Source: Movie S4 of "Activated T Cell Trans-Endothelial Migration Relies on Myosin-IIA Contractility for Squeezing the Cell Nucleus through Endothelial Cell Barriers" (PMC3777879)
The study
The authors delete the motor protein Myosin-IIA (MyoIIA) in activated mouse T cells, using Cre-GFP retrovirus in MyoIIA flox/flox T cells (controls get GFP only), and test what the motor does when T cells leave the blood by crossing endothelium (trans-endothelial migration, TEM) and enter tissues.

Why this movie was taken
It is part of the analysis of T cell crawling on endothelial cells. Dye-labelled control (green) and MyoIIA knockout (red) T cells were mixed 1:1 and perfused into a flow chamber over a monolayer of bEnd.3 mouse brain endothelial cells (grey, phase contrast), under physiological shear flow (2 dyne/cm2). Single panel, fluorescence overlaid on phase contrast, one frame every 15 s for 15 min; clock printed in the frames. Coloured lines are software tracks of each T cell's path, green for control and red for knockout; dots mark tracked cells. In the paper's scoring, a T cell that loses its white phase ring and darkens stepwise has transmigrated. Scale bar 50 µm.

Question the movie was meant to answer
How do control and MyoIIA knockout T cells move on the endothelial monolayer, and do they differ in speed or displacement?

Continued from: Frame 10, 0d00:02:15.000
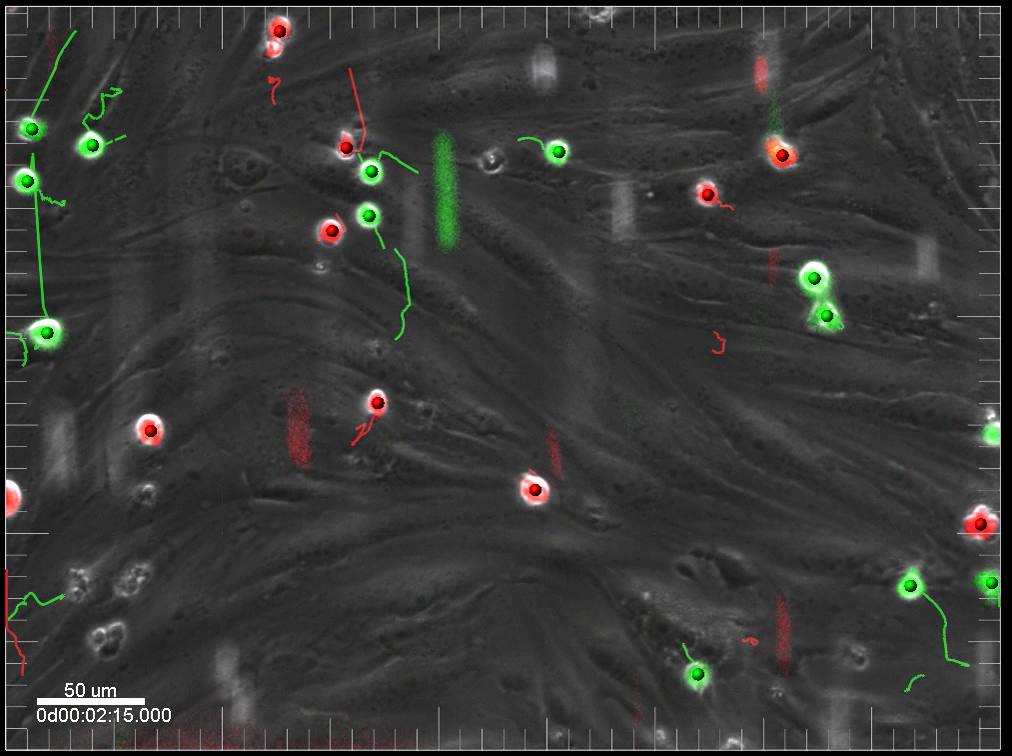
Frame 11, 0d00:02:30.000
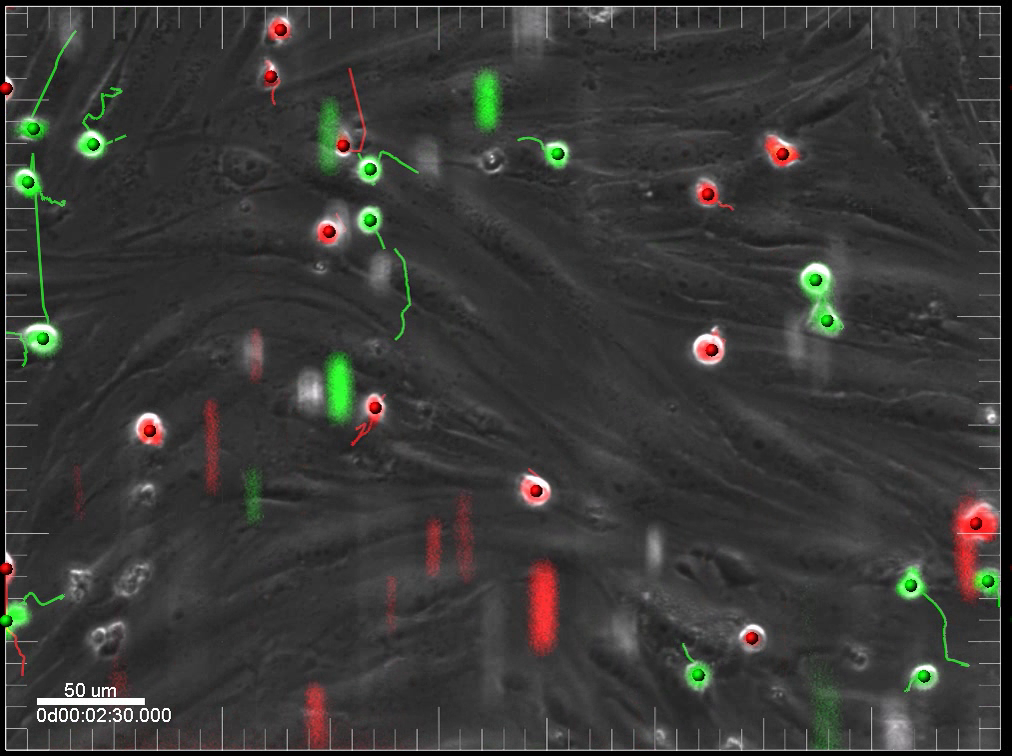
Capture is still the main event, and one contact has come apart. The knockout cell with a downstream lobe now appears as two tracked cells: one has held, while the smaller has moved about 13 µm downstream and become teardrop-shaped. The lobe was therefore probably a second cell touching it, not a protrusion. Its speed, over 50 µm/min, suggests a slip under shear rather than crawling. A large knockout at the field's edge has probably also slid, by about 33 µm, so weak early holds are not peculiar to controls.

Two knockout cells and a control have arrested as ringed bodies at sites empty 15 s ago. A control at the opposite edge has gone, either detached or out of view.

The slipping control has slowed further, to about 3 µm this interval, so its bonds are probably holding better. The control that crawled upstream at its edge has continued that way by about 2 µm and rounded up. A few other cells of both genotypes moved 2–3 µm, a plausible crawling pace, mostly downstream, so drag may contribute. One knockout is now angular with short points, probably spreading; it has not clearly crossed.

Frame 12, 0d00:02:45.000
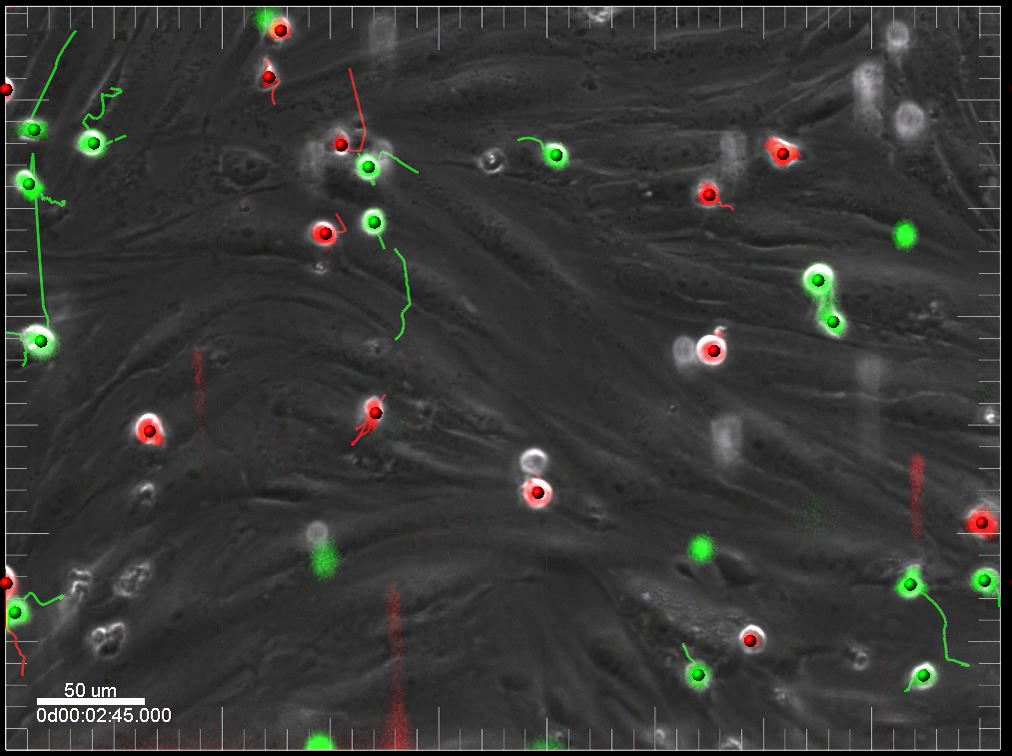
Capture has paused, and the cells already attached are consolidating their grip: no new labelled cell has clearly stopped, none has let go, and most of both genotypes moved under 2 µm. The control that had been slipping advanced only about 1.5 µm and has rounded up again, so its bonds are now carrying the load; its earlier broad shape was probably strain, not lasting spreading.

One knockout has stretched along the flow axis while moving about 3 µm downstream, the pace of slow crawling, though drag on a deformable body would look similar. The lower cell of a control pair moved about 3 µm across the flow, which drag does not readily explain, so it is probably pulling itself along.

Several passing control signals are compact, while knockout signals in the stream remain long streaks. Phase bodies are also less smeared, so a brief lull in flow between exposures is as likely as better braking by controls. No crossing is evident.

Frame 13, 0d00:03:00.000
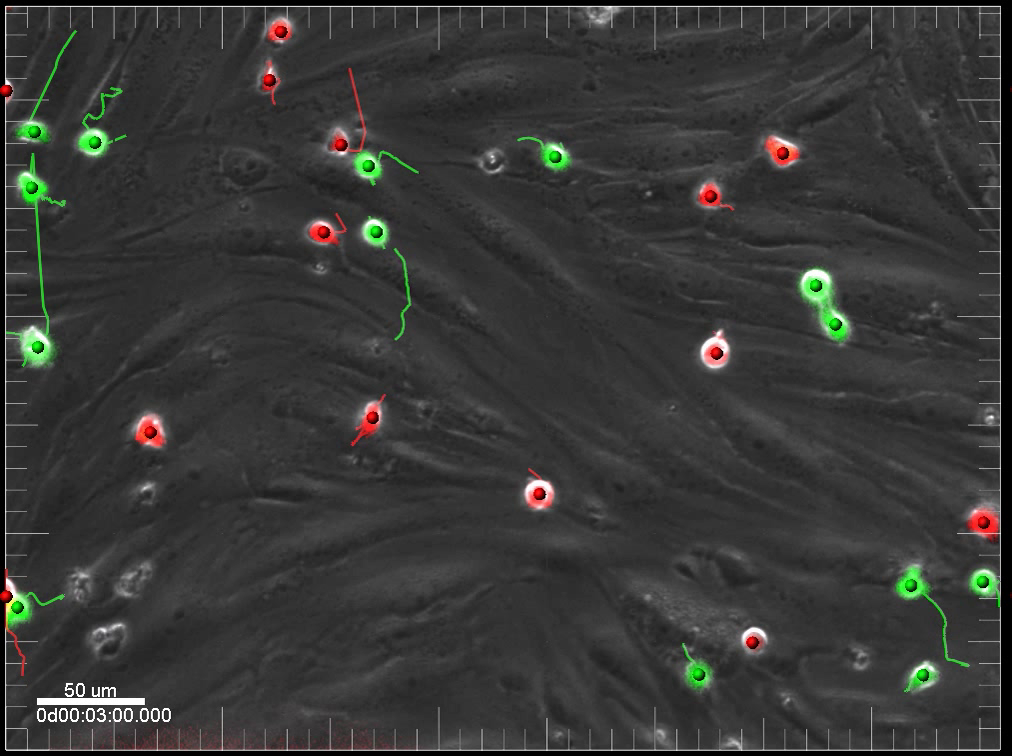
The system is passing from capture to settled adhesion: the stream has almost emptied of T cells, yet no tracked cell has let go. The passing phase bodies and compact control signals have gone without adding an arrest, so those controls were not being captured. Either the cell supply ended or the flow was changed; the frames cannot say which. About 14 cells of each genotype are now held, so from a 1:1 mix Myosin-IIA loss has not visibly impaired capture, though tracked cells may be a selection.

Attached knockouts are changing shape with little travel. One has become two-lobed and another has extended a point downstream, probably early actin-driven protrusion that does not need Myosin-IIA, although drag could also draw them out.

A control moved about 5 µm downstream and a knockout at the field's edge about 6 µm, still slip-like. Both cells of the linked control pair moved about 2 µm and remain joined by a dyed bridge, perhaps a stretched tail or tether. None has clearly crossed.

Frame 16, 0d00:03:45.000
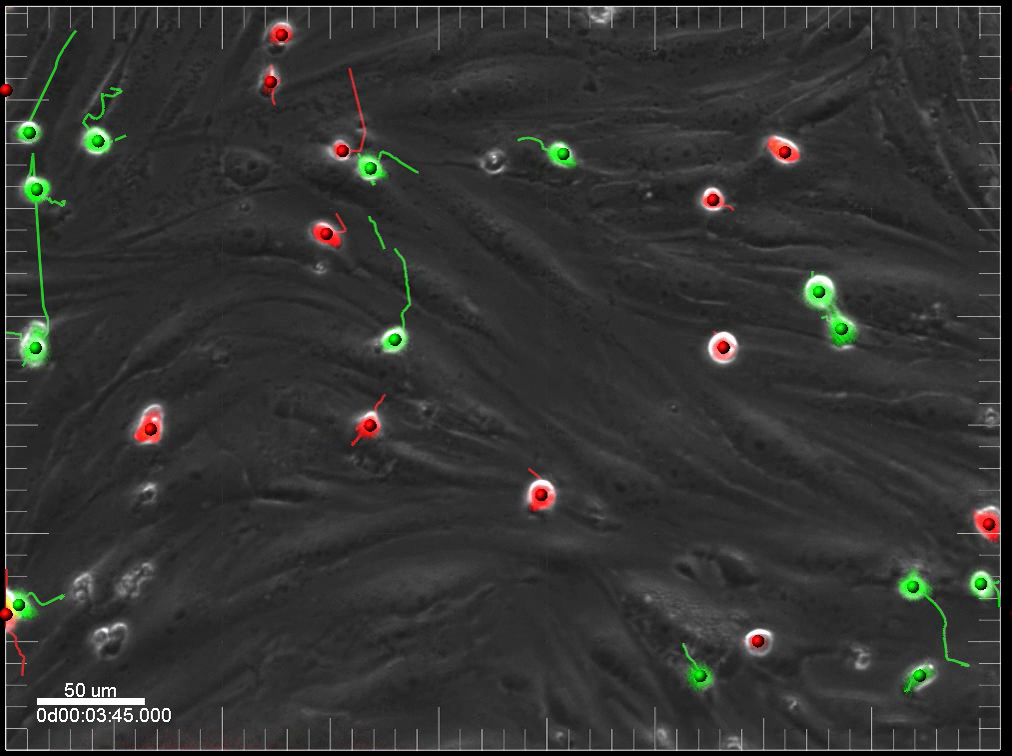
The population is now mostly testing its attachments and starting to move, with no clear new capture from the stream, but one control has failed to hold. After slipping about 8 µm in 30 s, it left its site, and a round, ringed control appeared roughly 43 µm downstream by the last exposure. Most likely its integrin bonds broke and re-formed there, though a new arrival could look the same. The separate tracks at the two sites mean the jump is not counted as crawling.

One ringed knockout withdrew its short point and moved about 4–5 µm, partly against the flow, which shear cannot explain. Without Myosin-IIA it can probably still pull itself along, presumably by actin protrusion and integrin traction. A control moved about 3.5 µm across the flow.

Another knockout has stretched upstream, its phase-bright lobe extending beyond the dyed body; this could be a protrusion or a tethered rear. The lower cell of the control pair has a weaker ring, perhaps from flattening, but stepwise darkening is not established.

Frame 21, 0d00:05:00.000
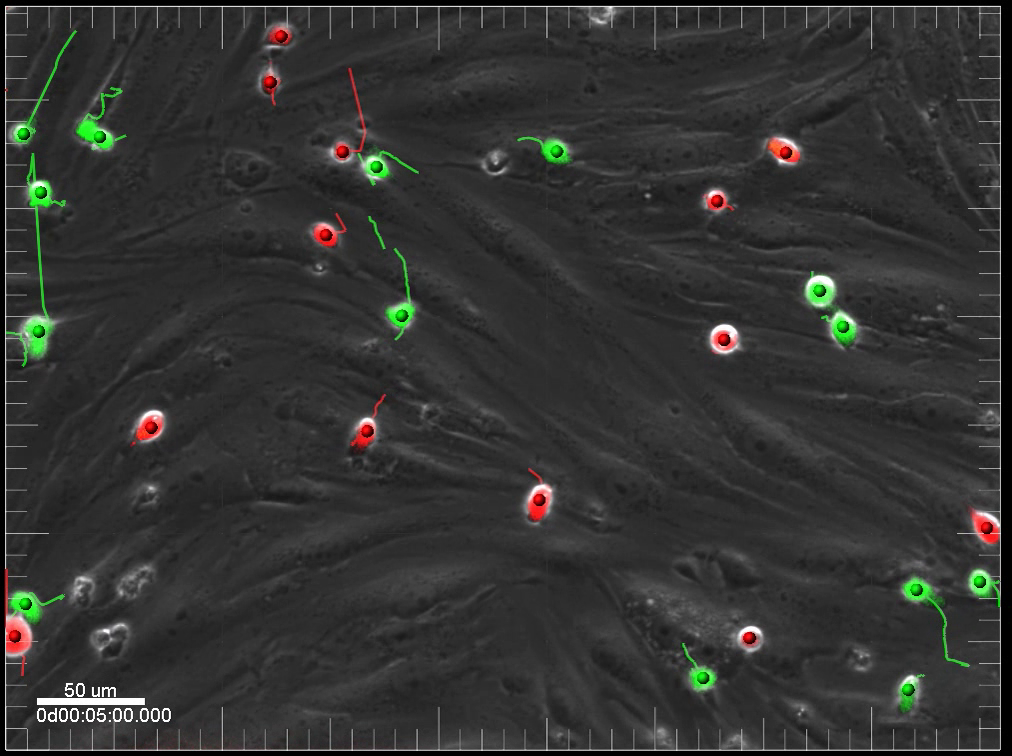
Sustained crawling is now emerging, clearest in the controls. One control has travelled about 12 µm upstream in small, successive steps, roughly 9 µm/min. Shear cannot drive that, so its front is probably pulling on integrin bonds while the rear lets go. A second has shifted about 7 µm upstream with dyed cytoplasm trailing behind, and a third about 8 µm obliquely downstream. Another has put out a broad dyed lobe without a phase ring, probably a flat leading protrusion. A fifth has lost its bright crescent with little travel and now lies as a compact, dim patch, either spread flat or starting to pass through.

Most knockouts fully in view moved 4 µm or less. One crept upstream while staying round, and another stretched along the flow axis with little net travel. A large, round knockout at the field's edge slid about 10 µm downstream, more like yielding bonds than crawling. This hints that knockouts protrude or stretch without translocating well, but several controls are also nearly stationary.

The linked controls have lost their bridge, and the lower one's ring is clearer, so its earlier dimming was not crossing. No transmigration is established.

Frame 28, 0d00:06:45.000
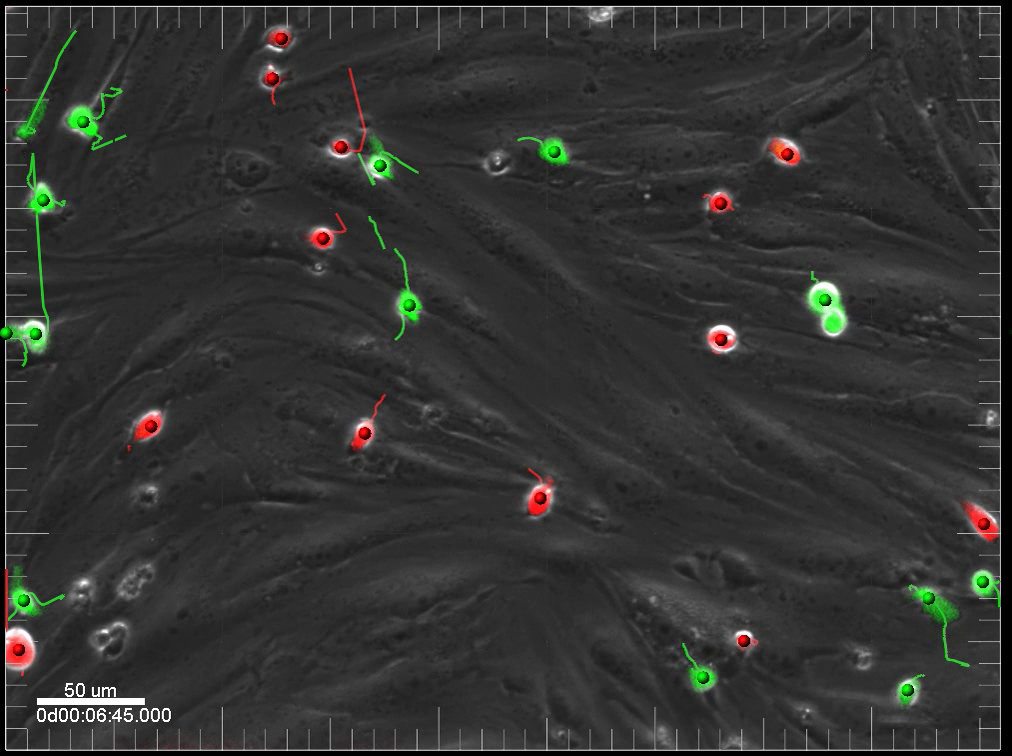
Some controls now appear to be crossing the endothelium, while most knockouts stay on top. One control near the field's edge has lost its bright ring and faded into a diffuse patch of dye, and another far downstream has spread into a dim, ringless lobe over the last 45 s. The control that dimmed by 5:00 has lost the rest of its bright edge without travelling. All three fit cells flattening beneath the monolayer, the stepwise darkening scored as transmigration, although spreading on top is not excluded. A fourth control keeps its ringed body while a dim lobe extends upstream, possibly a part already pushed through.

Another control has moved its body about 10 µm into the flat lobe noted at 5:00, confirming a leading protrusion. A control creeping upstream gained about 6 µm more. The linked pair have come into contact; the lower cell's lost track does not mean crossing, as it is still bright and ringed.

Most knockouts shifted under 3 µm, and none shows a comparable dim spread. This fits Myosin-IIA helping the body follow its protrusions, but numbers are small.

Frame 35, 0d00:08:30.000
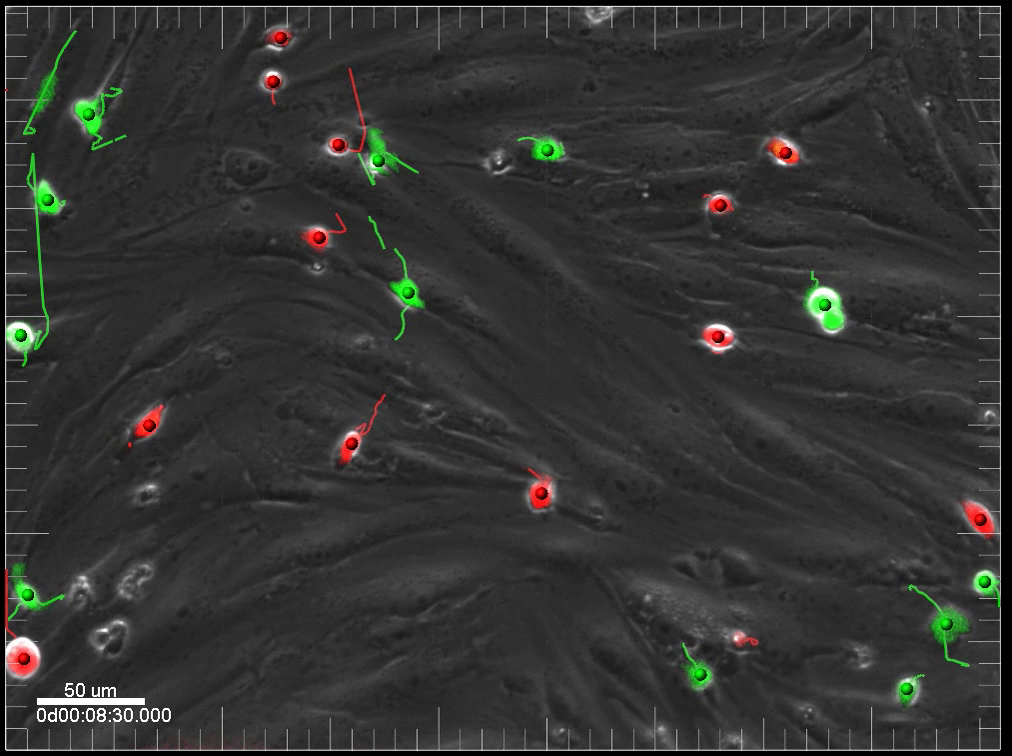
Two controls are now probably crawling beneath the endothelium, which strengthens the earlier reading of crossing. The faded one near the field's edge has moved about 13 µm upstream as a dim, stretched patch lying along the endothelial cells, and its lagging rear has come with it. The far-downstream one has shifted its dye about 11 µm into its lobe. Both remain diffuse and ringless; travel on top while very flat is not excluded.

The control with an upstream lobe has a larger, brighter lobe and a smaller ringed body, as if its contents are passing through the monolayer while the rear follows. Another control crept about 6 µm more upstream.

One knockout moved about 7 µm obliquely downstream while staying elongated, so Myosin-IIA loss does not abolish movement, though drag may help. Another has become a spindle lying along the endothelial cells and has lost much of its bright ring without travelling, so a knockout can flatten in place and fading alone need not mean crossing. Most others shifted under 3 µm with their rings intact. A small knockout has faded and lost its track but stays phase-bright, so crossing is not shown. The contrast still fits weak rear contraction limiting knockouts.

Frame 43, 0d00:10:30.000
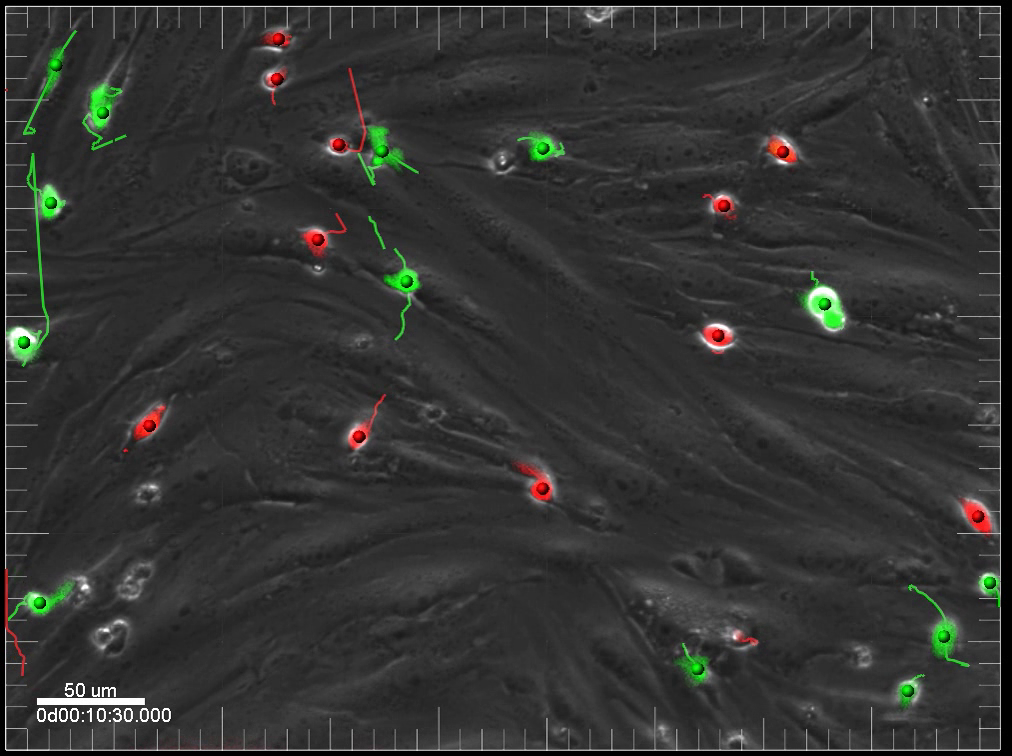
Control cells keep moving by drawing their bodies into flat protrusions, and one has probably finished crossing. The control with the upstream lobe has lost its remaining bright ring and is now a dim, irregular patch, as expected once the rear follows through. The faded control near the field's edge has gone about 13 µm farther upstream, still thin and ringless, probably beneath the endothelium. Another control withdrew its upstream lobe and put out a long, dim one to the side, so its earlier lobe was exploratory.

Knockouts are not simply inert. One pulled in its downstream extension and moved about 5 µm back upstream while rounding up, so some retraction occurs without Myosin-IIA. Another has put out a dim, ringless lobe upstream while its bright body barely moved, and two more show faint lobes on their downstream sides. These may be probing or starting to cross; knockouts can therefore form such lobes, but no body has followed one. One large, round knockout slipped about 8 µm downstream, then vanished within 15 s, probably detached by shear. Most others moved under 3 µm.

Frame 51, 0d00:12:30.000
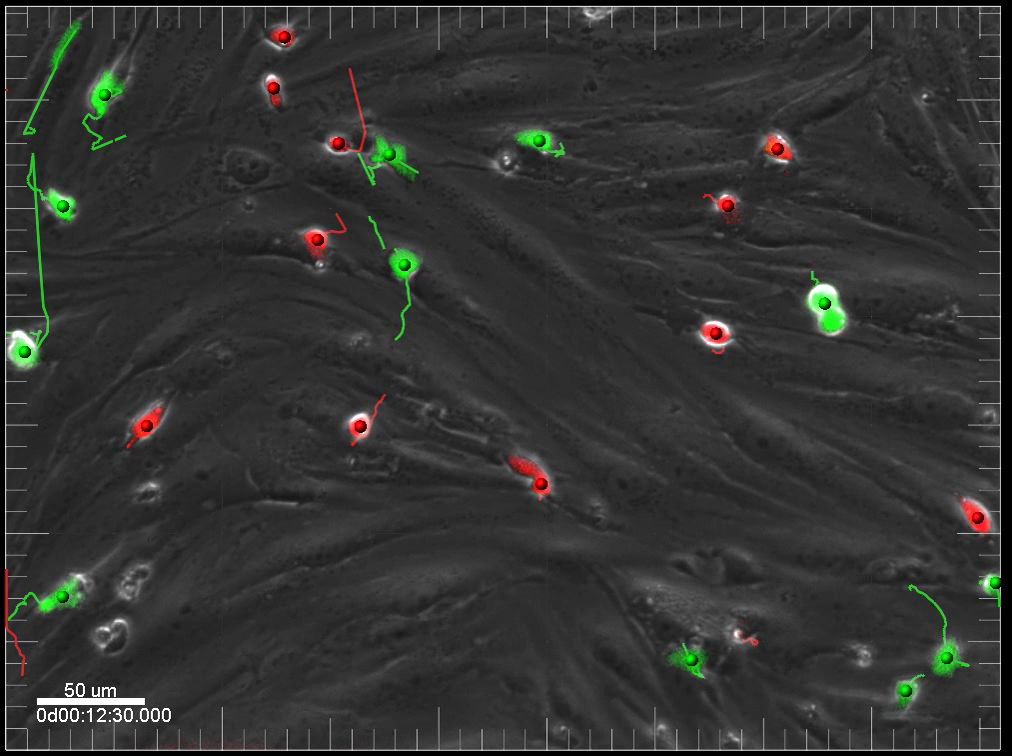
Controls are still converting protrusion into travel, while most knockouts deform with their bodies nearly in place. The control that had put out a long, dim lobe to the side has moved its body about 11 µm into it, confirming that lobe as its leading front. A far-downstream flat control likewise moved about 10 µm downstream, and two others went 7–8 µm upstream, against shear. The irregular control that had lost its ring is shortening its upstream lobe and enlarging one on the other side, so it is reversing its front. The thin control near the field's edge has crept farther upstream, still ringless and stretched along the endothelial cells, probably beneath them.

Among knockouts, the one with the upstream lobe has more dye in that lobe, yet its body advanced only about 2 µm: probably slow entry or stalled crossing. The two with faint downstream lobes have kept or enlarged them while their bodies moved 2 µm or less, so protrusion is sustained without transfer of the body. Another extended a dim process downstream and moved about 4 µm. A third kind of behaviour was stretching, then rounding up about 5 µm upstream, so retraction without Myosin-IIA is possible. The touching control pair stayed put, so control behaviour is not uniform.

